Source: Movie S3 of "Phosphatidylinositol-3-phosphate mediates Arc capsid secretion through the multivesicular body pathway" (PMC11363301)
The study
Arc is a neuronal protein, related to viral Gag proteins, that can form virus-like capsids and carry RNA between cells. The authors use biochemistry, live imaging and superresolution imaging to ask how Arc is handled inside cells and whether membrane phospholipids are involved.

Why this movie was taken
It follows a test of purified Arc on a strip of different lipids, and looks at living cells. A wild-type HEK293T cell (human line, no endogenous Arc) co-expresses HaloArc, mouse Arc fused to HaloTag and labelled with 200 nM JF549 HaloTag ligand (magenta), and EGFP-2xFYVE (green), which binds the lipid PI3P, found mainly on endosomes. Two-colour HILO (thin inclined light sheet) microscopy; one merged panel. The printed clock runs from 0 to 99 sec. There is a scale bar at lower right; its length is not stated for the movie (the related still figure uses 5 µm).

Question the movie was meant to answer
Where in the cell are the HaloArc and PI3P-marker signals, how does each behave over time, and what is their spatial relation, if any?

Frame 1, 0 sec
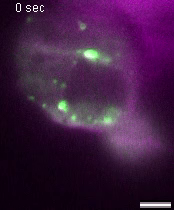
This HEK293T cell makes no Arc of its own, so all HaloArc here comes from the introduced gene, without neuronal partners. In neurons Arc works with endocytic proteins to promote AMPA-receptor internalization, so contact with endosomes is plausible. In most cells the kinase Vps34 makes PI3P on early endosomes, where FYVE-domain proteins dock to direct tethering, fusion and sorting; EGFP-2xFYVE borrows that binding to report where the lipid is exposed. The movie asks whether HaloArc accumulates on these membranes and stays with them as they move.

At the start, PI3P is concentrated in discrete compartments around a dim oval region, probably the nucleus. Small puncta, probably single endosomes, lie in the peripheral cytoplasm, one resolving as a ring as expected for marker on a vesicle's limiting membrane. Several larger bodies sit nearer the nucleus and could be endosome clusters or endosomes enlarged by probe overexpression. HaloArc is mostly diffuse in the cytoplasm, with a modestly stronger rim along one cell edge. That could be a cortical or plasma-membrane pool, but the PI3P marker also brightens just inside this edge, so dense cytoplasm and a small offset between the channels could produce much of it. The brightest PI3P bodies have near-white cores, indicating that HaloArc is also present there, although saturation could exaggerate the overlap. Shared movement would be stronger evidence. The strong HaloArc haze alongside is probably an out-of-focus neighbouring cell.

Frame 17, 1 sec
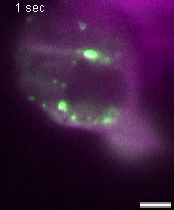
The PI3P compartments hold their positions over this second, with no visible fusion, splitting or directed run. In other cells, motor-driven endosomes often travel at about 1 µm per second, a shift that should be visible here if the scale bar is 5 µm, so these endosomes are probably paused or tethered, and the large bodies near the nucleus may also be too bulky or clustered to move quickly. Steady EGFP-2xFYVE signal suggests a stable PI3P supply, even though individual probe molecules probably bind and unbind.

HaloArc stays diffuse in the cytoplasm and enriched along the same cell edge. The pale cores also persist in the same large PI3P bodies, which argues against a chance crossing of freely moving particles. Because nothing moves, though, this interval cannot tell whether HaloArc is attached to these membranes, enclosed by them or simply overlapping them in depth.

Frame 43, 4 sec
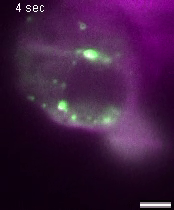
The PI3P-positive endosomes stay essentially in place for another three seconds, with no fusion, fission or directed run, and HaloArc keeps its diffuse cytoplasmic pool and edge-enriched rim. Even the small peripheral endosomes keep their spacing. If the bar is 5 µm, the one that resolves as a ring is about 1 µm across and shifts by only a small fraction of its width. Confinement by cytoskeleton, tethers or crowding is therefore more likely than free drift, though this interval cannot say which.

The ring's persistent hollow centre supports PI3P display on a limiting membrane. Small changes in the outline and brightness of the larger perinuclear bodies are no bigger than frame-to-frame flicker, so they do not show cargo or membrane exchange. The pale overlap in those bodies also persists, consistent with a stable HaloArc association, but without shared movement it remains co-location rather than proof of binding.

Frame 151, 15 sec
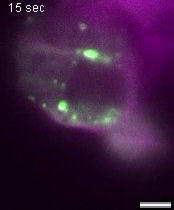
The PI3P endosomes remain confined for another 11 seconds, much longer than a single motor run would need, so a brief pause explains their stillness less well than tethering or crowding. The peripheral endosomes and perinuclear bodies keep their arrangement without visible fusion, fission or a directed run. If the bar is 5 µm, the ring-shaped endosome moves only about 0.1 to 0.2 µm, part of it a slight drift shared by the whole cell.

HaloArc still overlaps the brightest PI3P bodies. Soluble protein usually crosses micrometres of cytoplasm within seconds, so a lasting local excess implies retention, perhaps with constant molecular exchange. In the large body at the nucleus's lower flank, the palest patch stays off-centre, hinting that HaloArc favours a subregion, although imperfect channel alignment could do the same. Most smaller endosomes lack an obvious pale core, so accumulation may be selective or simply too weak to detect. The HaloArc rim also persists, with no visible transfer from it to endosomes.

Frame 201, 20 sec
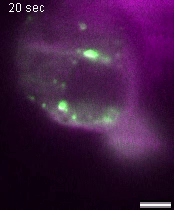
The PI3P compartments stay anchored for another five seconds, and HaloArc remains in the same pools: diffuse cytoplasm, edge rim and the pale cores of the brightest PI3P bodies. The small peripheral endosomes keep their spacing, with no visible fusion, fission or directed run. The PI3P signal on the large bodies and in the cytoplasm holds level, with no more than single-frame graininess, so there is no sign of lipid turnover in this interval.

The perinuclear group nearest the neighbouring haze shows a faint loop of PI3P beside a brighter spot, intermittently clear as noise varies. It is probably a larger vacuole-like endosome touching a smaller one, or a tight cluster, rather than a vesicle forming now. HaloArc is not obviously concentrated on this loop, so PI3P alone may not predict how much Arc accumulates; probe-rich bodies could instead differ in membrane density, or in how long they have been collecting Arc.

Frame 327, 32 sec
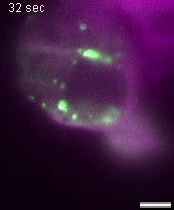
The large PI3P body above the nucleus slowly changes shape over these 12 seconds, while most other endosomes stay confined. Its rounded profile becomes a wedge extending toward the dimmer compartment beside it, gaining roughly 0.2 to 0.3 µm if the bar is 5 µm. The change builds gradually and is far slower than a typical motor run, so the body is probably deforming, turning or rearranging as a cluster. The dim neighbour stays distinguishable, so this is not evidence of fusion. A small endosome beside the nucleus also shifts and briefly elongates, which fits local jostling on a tether. At the far cell edge a small PI3P endosome loses much of its remaining signal and blurs along the edge, more likely slipping out of the light sheet than losing its lipid.

HaloArc stays with the reshaping body, modest support for retention there. Its palest part lies toward the end away from the extension, but the lower body's pale patch is offset to a similar side, so channel misalignment now looks a likelier explanation for the subregion suggested earlier. HaloArc's edge and cytoplasmic signals hold within a few percent, so no net shift of Arc from these pools to endosomes is detectable.

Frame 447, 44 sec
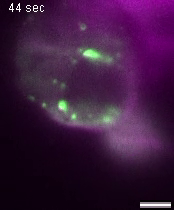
The upper PI3P body keeps its wedge shape over these 12 seconds instead of extending further, so its earlier reshaping has settled. It was probably a local rearrangement rather than the start of transport. The dim compartment at its tip remains distinct, again without evidence of fusion. On the lower large body, a small side bulge becomes less distinct as the outline smooths into a taper. A docked small endosome or short tubule may have shifted or been drawn in, but a slight turn or focus change could look the same. The other endosomes stay confined, including the peripheral ring.

HaloArc still overlaps both large bodies, but their pale cores are less white. HaloArc's signal falls by roughly 3 to 7% across this cell, on the bodies, in the cytoplasm and at the edge alike, yet hardly at all in the out-of-focus neighbours. A small focus or display change therefore fits better than bleaching of the whole field, and a release of Arc from the bodies alone does not fit. No HaloArc particle visibly leaves or arrives, and the edge rim persists. The association therefore looks long-lived, but whether HaloArc is on the membrane or inside remains unresolved.

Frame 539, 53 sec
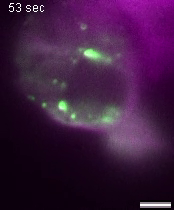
The PI3P compartments stay confined for another nine seconds, and the upper large body holds the wedge shape it reached earlier, so that rearrangement has neither reversed nor continued. The dim compartment at its tip and a small endosome at its opposite end both remain distinct. They may be tethered to it, as FYVE-domain tethers such as EEA1 do before endosomes fuse in other cells, but closeness at this resolution does not prove docking, and no fusion is visible.

In the perinuclear group near the neighbouring haze, the PI3P loop is clear again, with the brighter spot still against its flank. Its reappearance in the same place supports an enlarged endosome with a smaller one alongside, though a tight cluster remains possible. HaloArc still shows no clear excess on the loop, while the pale overlap in the large bodies and the edge rim persist. This again fits long-lived, uneven HaloArc association with PI3P compartments, without visible exchange between pools.

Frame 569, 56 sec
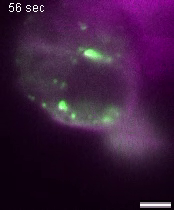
The PI3P endosomes stay confined for another three seconds, with no visible fusion, fission or directed run. The upper large body keeps its wedge shape with the dim compartment still at its tip. The peripheral ring looks intermittently like a crescent, but its outline flickers back and forth, so this does not show its membrane opening or PI3P being lost from one side.

A faint, pale punctum just beyond the wedge's tip also holds its place and its gap from that compartment, so it is probably another small tethered endosome. Its pale tone could mean that it carries HaloArc as well as PI3P, but weak PI3P signal over diffuse HaloArc would look similar. Without a HaloArc peak above the local haze, it does not establish Arc accumulation on small endosomes. HaloArc otherwise keeps its cytoplasmic pool, edge rim and overlap with the large bodies, again without visible exchange.

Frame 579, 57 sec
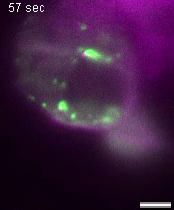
The PI3P endosomes stay confined over this second, with the upper large body keeping its wedge shape and its small neighbours. HaloArc seems to emerge at that body's blunt end, away from the extension, where a narrow HaloArc-rich fringe appears only at the very end of the interval. This is probably not Arc budding off or arriving: the HaloArc rim on the far side of the nucleus moves in the same direction at the same moment while the PI3P marker stays put, so a brief misalignment of the two channels explains it better.

That slip is still informative. Displaced slightly from the PI3P signal, HaloArc at this body appears as a local peak, which supports a real concentration there and weakens saturation of the PI3P signal as the sole cause of the pale core. The small endosomes show no equally clear fringe, consistent with uneven accumulation, though a weaker pool could go undetected.

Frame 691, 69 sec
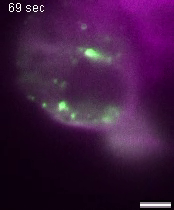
The HaloArc association with the large PI3P bodies persists for another 12 seconds while the endosomes stay confined. The HaloArc fringe beside the upper body is gone in well under a second, as the edge rim also snaps back, and its pale overlap remains without any particle visibly departing. That supports a brief channel misalignment rather than Arc budding or arriving, and fits continued local HaloArc retention.

The lower large body regains a small PI3P-positive shoulder, which emerges gradually over the first few seconds and then persists on the side facing its small neighbour. This makes the earlier suggestion that the bulge had been drawn in less likely. A docked endosome or short tubule probably shifts into and out of view, although a turn of the whole body could look the same. No fission or transfer to the neighbour is visible. The upper body keeps its wedge while its blunt end draws in slightly, and the small ring-shaped endosome keeps its hollow centre. Between the ring and the upper body a faint, blurred PI3P spot slowly strengthens, probably an endosome drifting toward the light sheet.

HaloArc's signal in the cytoplasm and over the nucleus recovers to near its starting level, and the edge rim does not dim further. Bleached dye would not recover this way, so much of the earlier dimming was probably focus or display variation rather than loss or relocation of Arc.

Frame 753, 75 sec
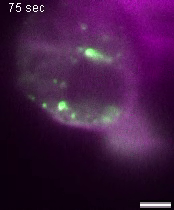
The PI3P endosomes stay confined for another six seconds, while the lower large body's shoulder shrinks and then partly returns. The projection weakens over the first three to four seconds, but a small one still points toward the neighbouring endosome at the end. That endosome keeps its place and its gap. Because the shoulder comes and goes, reversible motion fits better than fusion or fission. A small docked endosome or short tubule is probably wobbling in and out of view, although the whole body could be rocking. The body also begins to bulge on its opposite side, toward the nearby cell edge.

The upper body keeps its wedge and its small neighbours, so the two large bodies rearrange independently rather than under one cell-wide pull. HaloArc's pale overlap stays with both, including the lower body as its outline changes, which fits retention there. Both pale patches still sit toward the same side, so channel offset remains a likely reason for their position within each body. No HaloArc particle visibly leaves or joins them.

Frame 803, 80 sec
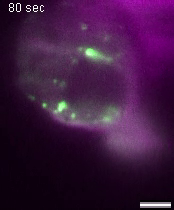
A small PI3P-positive punctum now moves inward from beside the cell edge toward the lower large body, the movie's clearest directed movement. It becomes visible at about 76 to 77 sec next to the HaloArc-rich rim and covers roughly 0.7 µm in just over three seconds if the bar is 5 µm, about 0.2 µm per second. The body meanwhile loses its shoulder toward the small neighbour and stretches the opposite way, so by 80 sec the punctum nearly touches its new edge-facing lobe. Two membranes drawing together like this suggests an endosome approaching a tether or short track on the body. In HeLaM cells early endosomes mostly make short, slow moves of this kind [PMC3167862]. A tubule tip retracting into the body could look similar. Where the punctum came from is not seen, so delivery from the plasma membrane is only a possibility.

HaloArc signal travels with the punctum: a local HaloArc peak follows the PI3P peak along the same path and brightens with it, more strongly than spill-over of the PI3P signal in a compressed merge would explain. This is shared movement at last, and it supports HaloArc being carried by a PI3P-positive compartment. HaloArc's pale overlap also stays with the reshaping body. The upper body and the other endosomes remain confined.

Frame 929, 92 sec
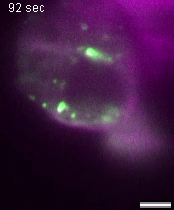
The small PI3P punctum closes the last gap and joins the edge-facing lobe of the lower large body within about a second, by roughly 81 sec, after which no separate punctum is seen. The lobe's PI3P signal peaks as they meet and then settles slightly, leaving an elongated body that keeps its stretch toward the cell edge. This is docking or merging as far as the outlines show. Fusion of the two membranes is possible, as FYVE-domain tethers promote it in other cells, but a tightly docked endosome or a retracted tubule would look the same at this resolution. The movement ran inward from the edge, so it does not support recycling to the surface.

HaloArc follows the same course: its peak at the punctum becomes continuous with the HaloArc at the lobe, where it remains. The compartment therefore appears to bring its HaloArc to the body, although the amount cannot be measured here. At about 88 to 92 sec a faint PI3P shoulder returns on the side facing the earlier neighbour, again fitting a cluster whose members shift. HaloArc overlap stays at the edge-facing end of this body and at the blunt end of the upper one, and both pale cores look slightly whiter together at the end, more likely display or focus variation than recruitment. The upper wedge, peripheral ring and PI3P loop remain in place.

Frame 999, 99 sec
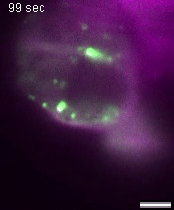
Most PI3P endosomes end the movie as confined as they began, and HaloArc still overlaps the same two large bodies. The clearest change in these last seconds is in the lower body, which loses most of its small remaining shoulder on the nuclear side by about 97 sec and becomes a more compact oblong. Its small neighbour does not move, and no fragment or fusion partner is visible, so this again fits reversible rearrangement or rocking of clustered endosomes. The PI3P loop looks more filled in, but its contrast has varied throughout, so this does not show a membrane change.

HaloArc stays concentrated at this body's edge-facing end, where the incoming punctum joined it, through the reshaping. Over 99 seconds, then, the movie supports lasting HaloArc retention at some PI3P-positive compartments, beside diffuse cytoplasmic and edge pools. The one compartment seen to travel carried HaloArc signal with it, so shared motion is supported by a single event. The movie cannot show whether Arc binds PI3P itself, another lipid or protein there, or lies inside these compartments.

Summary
In this HEK293T cell, EGFP-2xFYVE marks PI3P exposed on endosomes, while introduced HaloArc forms a diffuse cytoplasmic pool, a modest edge rim and local excesses at the large PI3P bodies. Known from other work, Vps34 makes most early-endosomal PI3P [PMC8946653], and Arc acts with endocytic proteins in neurons [PMC6168463]. From 0 to 99 sec most endosomes stay confined, probably tethered or crowded. The two large bodies beside the nucleus change shape locally: one becomes a wedge between about 20 and 32 sec and holds it, and the other loses and regains a shoulder (44 to 78 sec). At about 76 to 77 sec a small PI3P punctum appears beside the cell edge, moves inward roughly 0.7 µm (if the bar is 5 µm) while the second body stretches toward it, and joins that body's lobe by about 81 sec. HaloArc signal moves with it. A faint shoulder then returns and is mostly lost again by 97 sec. One endosome at the far edge blurs out of view in the first 40 sec and another slowly appears between the ring and the upper body from about 50 sec, probably by moving through the light sheet. HaloArc's dimming of a few percent to about 57 sec largely reverses by 75 sec, so bleaching does not explain most of it.

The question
The movie answers this partly. PI3P marker lies on small peripheral endosomes and larger bodies near the nucleus; HaloArc is mainly cytoplasmic, and overlaps the two brightest PI3P bodies at 0, 20, 53, 75 and 99 sec. Overlap continues as these bodies reshape (20 to 53, and 75 to 99 sec). A brief channel slip at 57 sec exposes a HaloArc peak, which argues against marker saturation alone. From 77 to 81 sec HaloArc and PI3P signals travel together on one punctum, which adds shared motion to co-location. The relation is therefore lasting co-location, with one example of co-transport. For the small stationary endosomes the merged, compressed panel cannot separate HaloArc from spill-over of the PI3P signal. Direct PI3P binding is not shown: membrane binding, enclosure and another partner remain possible.

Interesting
First, the punctum that joins the lower body carries HaloArc signal with its PI3P, suggesting that Arc-bearing endosomes can deliver Arc to larger PI3P compartments. Confidence is moderate that the signals move together, but low that membranes fuse, since docking or a retracting tubule would look the same. Raw separate channels, a content-mixing assay, Rab5/Rab7 markers and a HaloTag-only control with the PI3P probe would test this.

Second, the two large bodies reshape independently while most neighbours stay put, suggesting rearranging endosome clusters. Confidence is moderate; rocking or focus change could contribute. Fast volumetric superresolution imaging, correlative electron microscopy and nocodazole would distinguish these, and lower probe expression would test whether 2xFYVE causes the enlargement.

Third, HaloArc is much clearer on the large bodies than on the loop or ring-shaped endosome, so PI3P may not be sufficient for accumulation. Confidence is low, because weak signal could hide there. The edge rim is also uncertain: it is only about a fifth brighter than nearby cytoplasm and lies just outside a similar rise in the PI3P marker, so channel offset could contribute. Acute Vps34 inhibition, a membrane dye, a PI(4,5)P2 sensor and photoactivated Arc would test what holds each pool and whether Arc moves between them.

